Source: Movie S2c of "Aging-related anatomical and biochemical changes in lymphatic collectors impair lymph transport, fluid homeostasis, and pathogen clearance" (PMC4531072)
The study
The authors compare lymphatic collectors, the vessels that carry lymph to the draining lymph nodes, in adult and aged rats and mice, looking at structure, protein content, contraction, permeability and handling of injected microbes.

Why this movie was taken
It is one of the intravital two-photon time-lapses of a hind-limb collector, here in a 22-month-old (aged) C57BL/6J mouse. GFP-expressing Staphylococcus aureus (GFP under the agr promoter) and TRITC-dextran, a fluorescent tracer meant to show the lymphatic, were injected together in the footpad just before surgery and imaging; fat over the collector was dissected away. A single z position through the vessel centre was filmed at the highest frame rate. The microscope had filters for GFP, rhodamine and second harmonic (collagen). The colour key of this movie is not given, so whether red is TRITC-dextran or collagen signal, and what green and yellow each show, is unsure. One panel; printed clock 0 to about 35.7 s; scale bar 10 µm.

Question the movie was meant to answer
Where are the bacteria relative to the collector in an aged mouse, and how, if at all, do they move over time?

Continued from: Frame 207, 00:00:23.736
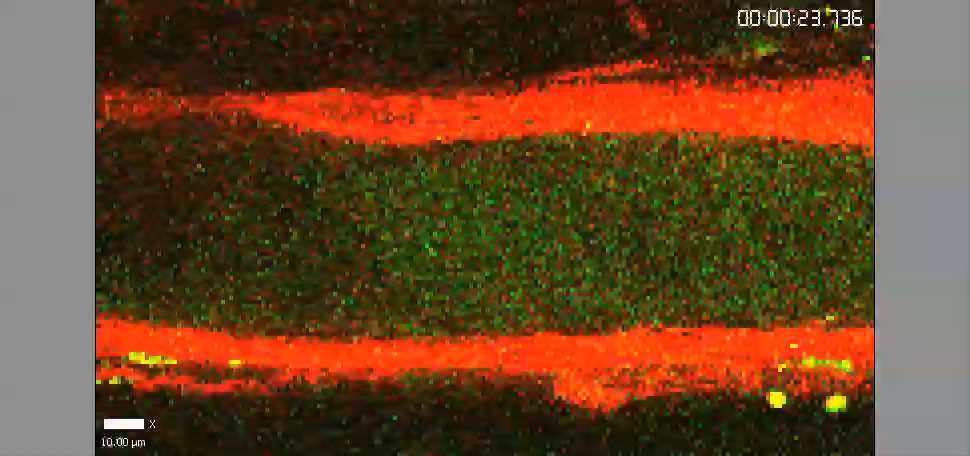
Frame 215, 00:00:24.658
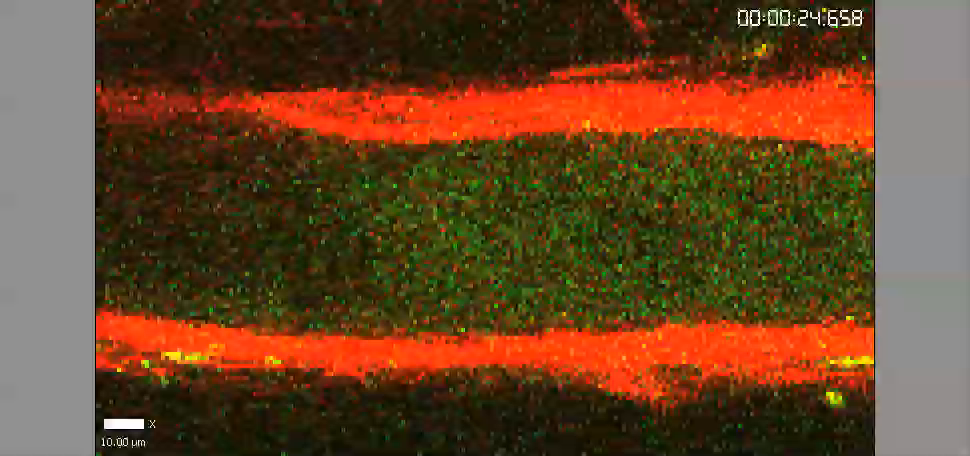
The tissue around this collector rests for about 0.8 s, then a new breathing-like jerk carries the wall-associated spots along with it. Until 24.54 s the outer spots stay almost motionless. By 24.66 s the bulge and the nearer outer spot have moved about 14 µm, keeping their spacing. That spot now lies almost where its neighbour was, while the neighbour has probably left the field, so neither seems to have moved through tissue by itself. Spots within the same wall shift only 9–10 µm and the opposite wall barely moves, as expected if the jerk began partway through the scan.

In the lumen, a particle, probably a bacterium, appears about 14–15 µm from the wall at 24.31 and 24.54 s. If it is one particle, it travels roughly 80 µm/s, slower than earlier particles at similar depth. Flow may have slackened, or the particle may lie off the central plane. The lumen keeps its width, and no spot crosses the wall.

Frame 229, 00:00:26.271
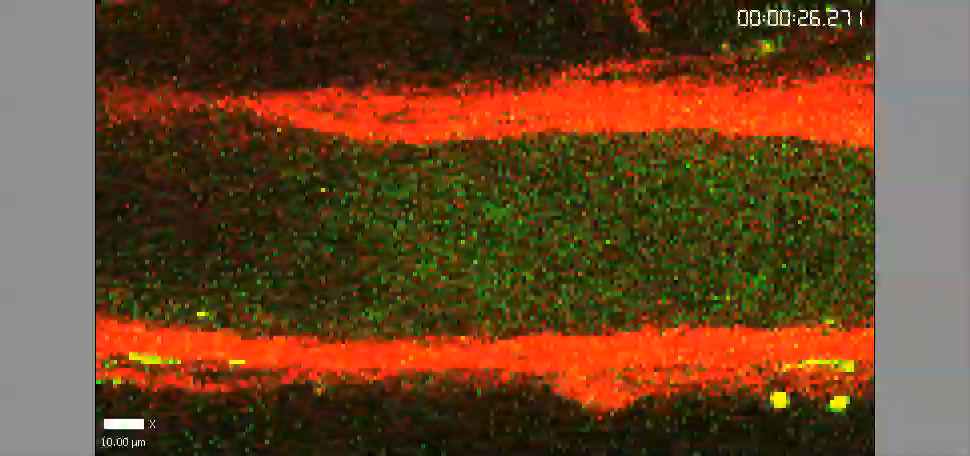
Lymph is flowing briskly again through this collector, so the slow particle near 24.4 s probably lay off the central plane. A particle, probably a bacterium or clump, can be followed about 15 µm from the wall opposite the outer spots from 25.35 to 25.93 s, its speed rising from roughly 140 to 200 µm/s. The lumen is about equally wide along this stretch, so the particle more likely drifts from a slower depth into the fast plane; a true rise in flow is possible. A second particle runs near mid-stream at about 200 µm/s around 25.8 s.

A speck appears against the inner face of the other wall near the upstream end at 25.93 s. It stays within about 1 µm along the vessel but moves inward, to about 4 µm from the wall by 26.27 s. It is probably a bacterium or clump lifting from the endothelium or drifting up in nearly stagnant lymph. None was seen within the wall there beforehand, so its origin is unknown, and entry from outside the imaged plane is possible.

The opposite wall, barely moved at 24.66 s, is carried about 16 µm by 24.89 s, confirming the scan-timing explanation. The tissue then recoils, mostly by 25.23 s, and the outer neighbour re-enters view about 15 µm from its partner, so both stayed tethered. No spot is seen passing through the wall.

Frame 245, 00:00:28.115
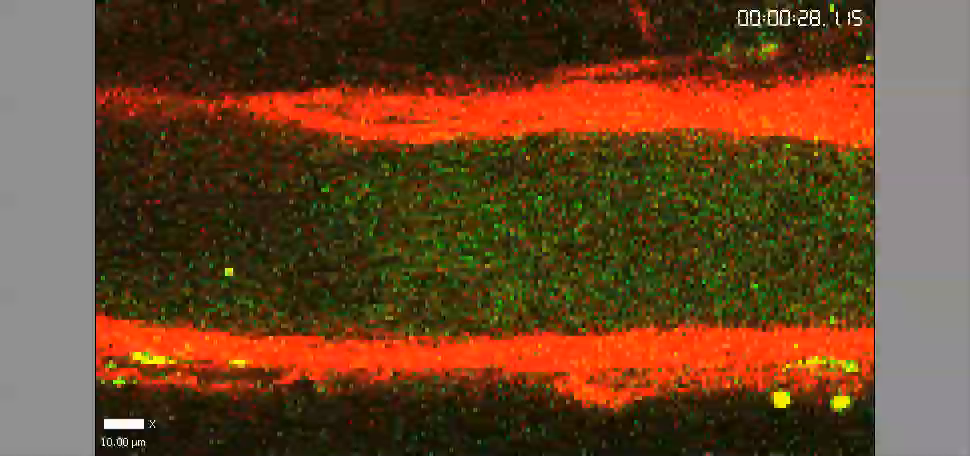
A small particle, probably a bacterium or clump, moves away from the wall that holds the outer spots without being swept along it. The speck first seen at that wall's inner face drifts on into the lumen, reaching about 7 µm from the wall by 26.50 s with no downstream progress, and is faint at 26.62 s. At 26.73 s what is probably the same particle lies about 8 µm in, some 24 µm further along as the tissue jerks, and it is not seen again. It was therefore not firmly attached. At that depth lymph elsewhere carries particles at 70–100 µm/s, so it probably sat in a nearly stagnant pocket or near the roof or floor of the vessel, where the plane is off centre. No other distinct particle can be followed until 28.12 s, when one appears near the upstream end, about 14 µm from that wall. One sighting gives no speed, but delivery from the footpad continues, sparsely.

Another jerk, about 2 s after the last, carries the wall bulge and nearer outer spot roughly 21–22 µm along the vessel at 26.85 s. They recoil to within 3 µm by 27.19 s, then creep back almost completely, again showing elastic tethering. Spots just outside the opposite wall return similarly, so they too are tissue-held, whether bacteria or autofluorescent cells. The lumen's dip to about 37–39 µm recovers within 0.35 s as transient fibres disappear, favouring plane shift over contraction. No spot crosses the wall.

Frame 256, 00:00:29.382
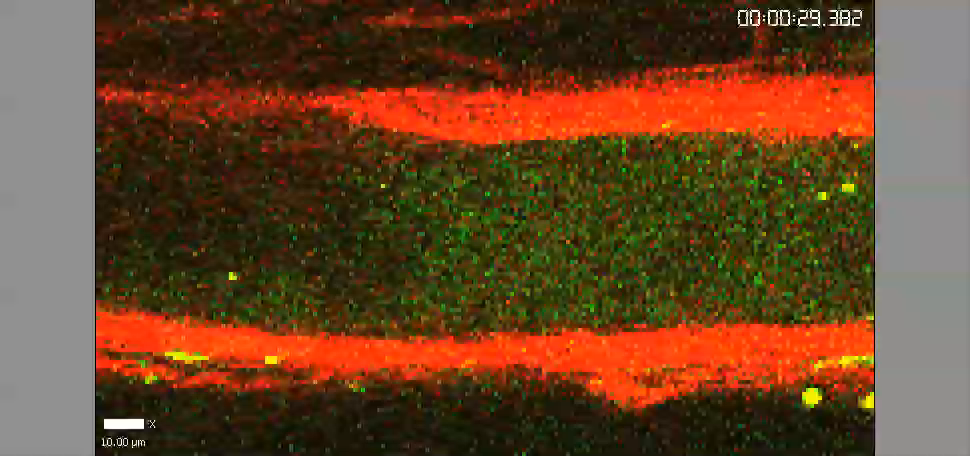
Lymph is still flowing through the aged collector and brings another small group of particles, probably bacteria, in the layer about 13 µm from the wall opposite the outer spots. Two appear there at 28.81 s, about 31 µm apart. If paired correctly, they advance at roughly 155 and 190 µm/s by 28.92 s. The trailing one then continues at about 160 µm/s to 29.15 s, within the range expected for this layer. Of the two near the downstream end at 29.38 s, one may be this particle, but a tissue jerk would inflate its final speed. The particle last seen upstream is gone by 28.35 s; another now nearby is probably a new arrival.

The outer spots rest until 28.92 s, then one moves about 14–15 µm with the wall bulge. By 29.38 s they are recoiling, still about 7 µm forward, as the opposite wall, scanned at a different moment, lies about 17 µm forward. Tethering and breathing-like motion thus persist. The lumen shows no contraction, and no spot crosses the wall.

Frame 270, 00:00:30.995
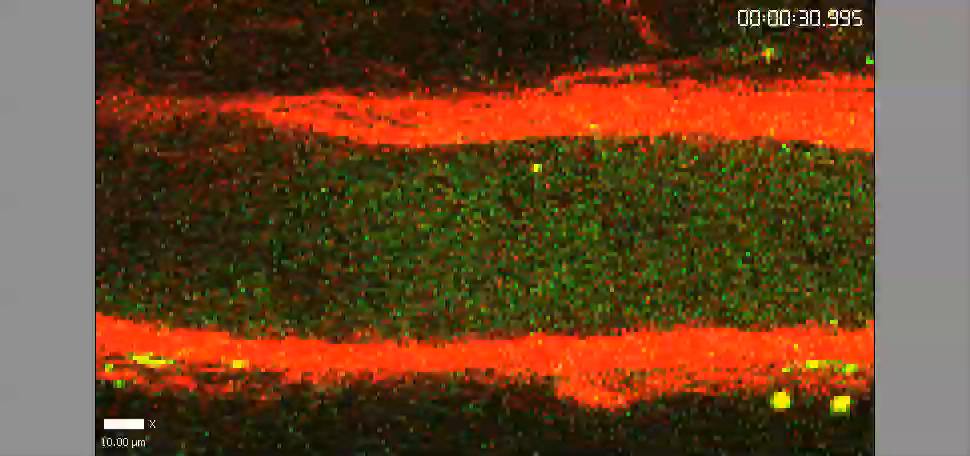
Lymph keeps its layered, one-way flow through the aged collector while the wall springs back from the last jerk. The earlier particles near the downstream end are gone by 29.61 s, as expected if carried on. A new one, probably a bacterium or small clump, lies near mid-stream at 29.96 s and, if paired correctly, advances about 47 µm by 30.19 s (roughly 200 µm/s). Another, seen at 30.77 s and 31.00 s, lies 7–9 µm from the wall opposite the outer spots and covers about 21 µm, or 90 µm/s. Because the tissue is nearly still, these speeds owe little to its movement, and they again support laminar flow.

The outer spots recoil about 8 µm, over half in the first quarter second, then creep to rest, still tethered. A faint speck on that wall's inner face downstream shows in most frames and follows the recoil instead of the stream. It may be an adherent bacterium, though wall autofluorescence is possible. The lumen shows no contraction, and no spot crosses the wall.

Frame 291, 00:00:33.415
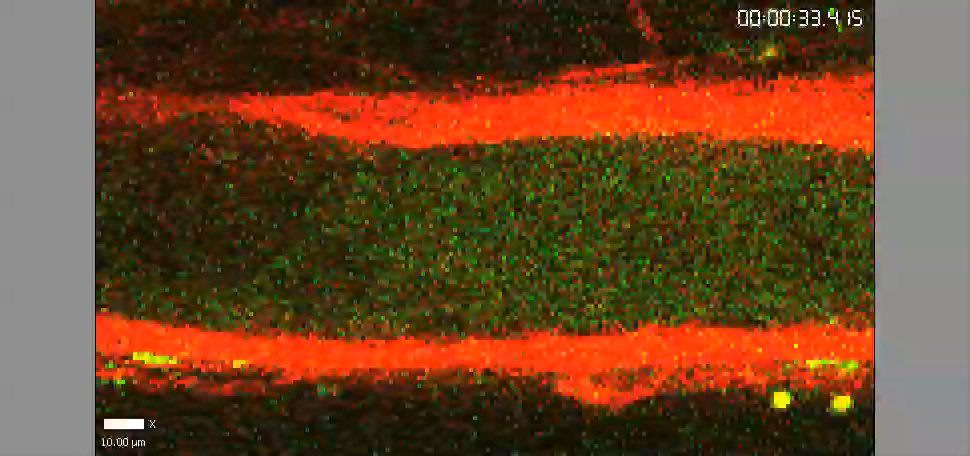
Lymph carries two particles, probably bacteria, through the aged collector side by side in different layers, and their speeds differ as laminar flow predicts. The one in the slow outer layer has advanced another 33 µm by 31.34 s (about 95 µm/s), still roughly 7 µm from the wall opposite the outer spots, matching its earlier 90 µm/s. A second, bright particle about 20 µm from the other wall covers some 68 µm between 31.23 and 31.57 s, or roughly 200 µm/s, overtaking the first. Both are gone by 31.80 s, through onward flow or plane shift, and no distinct one follows, suggesting another delivery lull.

At 31.80 s a new jerk carries the nearer outer spot and wall bulge about 20 µm together. They recoil to within 2 µm by 32.26 s, then creep back almost completely. The inner-face speck downstream also reappears in place, favouring retention, though not proving bacterial adhesion. The lumen's dip to roughly 37 µm recovers within 0.5 s as transient fibres disappear, again favouring plane shift over contraction. No spot crosses the wall.

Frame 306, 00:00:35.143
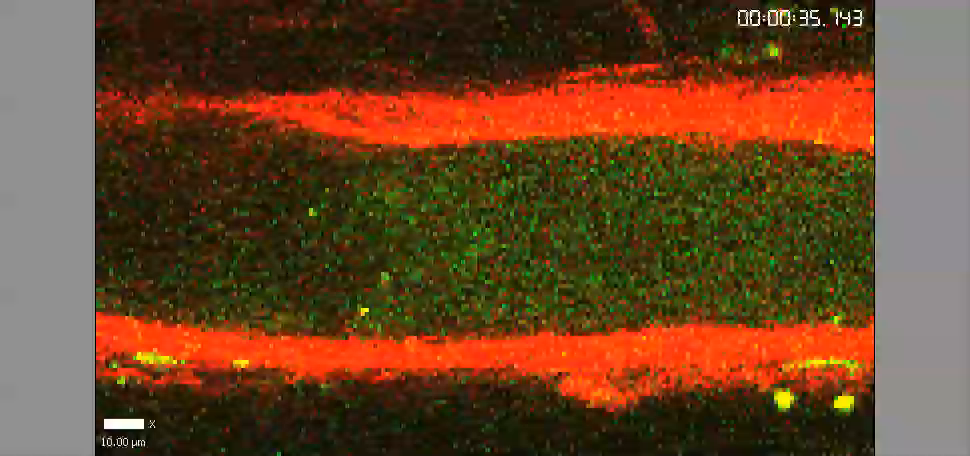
Lymph resumes delivering particles, probably bacteria, so the last lull was again temporary. One shows at 33.99 s about 5 µm inside the wall opposite the outer spots, too briefly to follow. From 34.80 to 35.14 s a faint particle 3–6 µm from the wall holding the outer spots is seen in four successive frames, advancing about 21 µm at roughly 60 µm/s. Another, about 15 µm from that wall, would give roughly 115 µm/s, but it rests on two sightings and is tentative. Both fit slow outer layers of a laminar stream. The mid-stream particle at 35.14 s gives no speed.

A jerk about 2 s after the last carries the outer spots, wall bulge and inner-face speck about 6 µm together by 33.99 s. Most of this recoils by 34.34 s, and the outer spots end within about 1 µm of their starting places. The opposite wall, probably scanned at another moment, shifts about 13 µm. The speck's ride with the wall supports retention, not proven adhesion. The lumen stays about 47 µm wide at rest, and no spot crosses the wall, so escape remains unobserved.

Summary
This aged collector acts as an open conduit: lymph carries particles, probably single *S. aureus* or small clumps, along its roughly 50 µm lumen. The stream is one-way and layered, and many particles can be followed frame by frame. Those near mid-stream move at about 190–250 µm/s (2.42–2.76, 6.68–7.03, 8.87–9.33, 22.93–23.28, 31.23–31.57 s), those about 5–9 µm from the endothelium at 55–100 µm/s (0.3–2.5, 11.18–12.10, 30.77–31.6 s), and one hugging the inner face creeps at about 15 µm/s (0 to about 3 s). Two neighbours separate between 15.21 and 15.56 s, as shear predicts. Delivery comes in bursts with lulls, notably about 18–22.5 s, probably through uneven release from the footpad.

A second set of bright spots stays within and just outside the wall from 0 to 35.14 s. Fifteen jerks, averaging 2.3 s apart, carry these spots along with the wall; both then recoil quickly and creep back, so tissue holds them. Their resting places shift only 4–5 µm in 35 s. The jerks are probably anaesthetised breathing. Apparent lumen narrowing at each jerk recovers within half a second, so no convincing phasic contraction is seen. The resting width falls gradually from about 52 to 47 µm while the wall opposite the outer spots looks thicker; a slow drift of the plane is likely, though a small tonic narrowing is possible. Footpad injection pressure or distant pumping may drive the flow.

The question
The movie answers this partly. Bacteria-like particles occupy two places: the lumen, where lymph transports them passively, and the wall and its outer side, where spots move only with tissue. Luminal transport is clearest at 8.87–9.33, 11.18–12.10 and 22.93–23.28 s. The wall-associated spots appear at 0, 8.41, 17.51, 26.27 and 35.14 s, and their tethering shows in each recoil. This distribution is compatible with bacteria having escaped the aged collector. However, no crossing is seen, the spots were present from the start, and neither bacterial identity nor contamination during surgery is resolved. The companion movie of an adult collector also shows a spot persisting among the wall fibres just outside the lumen, so one such view per age cannot attribute the pattern to ageing; counts across animals are needed.

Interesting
First, flow persists for 35 s without evident local contraction. A peak near 220 µm/s implies wall shear of roughly 17 per second if the vessel is round. Pumping may be suppressed by age, anaesthesia or surgery. I am fairly sure of the absence of a phasic contraction here and unsure of the cause; longer recordings in both ages, with injection pressure varied, would test it.

Second, some wall spots form streaks about 10 µm long following the wall's layers. Persistent spots signal in both channels, but so do the flowing particles, in a similar ratio, so the two-channel signal does not separate them from bacteria. They could be bacteria lined up in matrix, bacteria inside elongated phagocytes, or lipofuscin-rich cells. I am confident of the shape but not its identity. Uninfected aged mice, spectral imaging, and staining for macrophages and *S. aureus* would separate these.

Third, particles at the endothelium behave in three ways: one creeps along the inner face at the start; a speck downstream, visible from about 14 to 35 s, follows only the wall's recoil; and another, from 25.9 to 26.6 s, leaves the upstream wall and moves about 7 µm into the lumen with almost no downstream travel. Bacteria may sometimes lodge on endothelium, perhaps where glycocalyx is thin, and slow pockets may exist near the wall; valve regions are known elsewhere for low-velocity flow (PMC5454878), but no valve is seen here. This is tentative; fast volume imaging with glycocalyx labelling or enzymatic removal could test it.

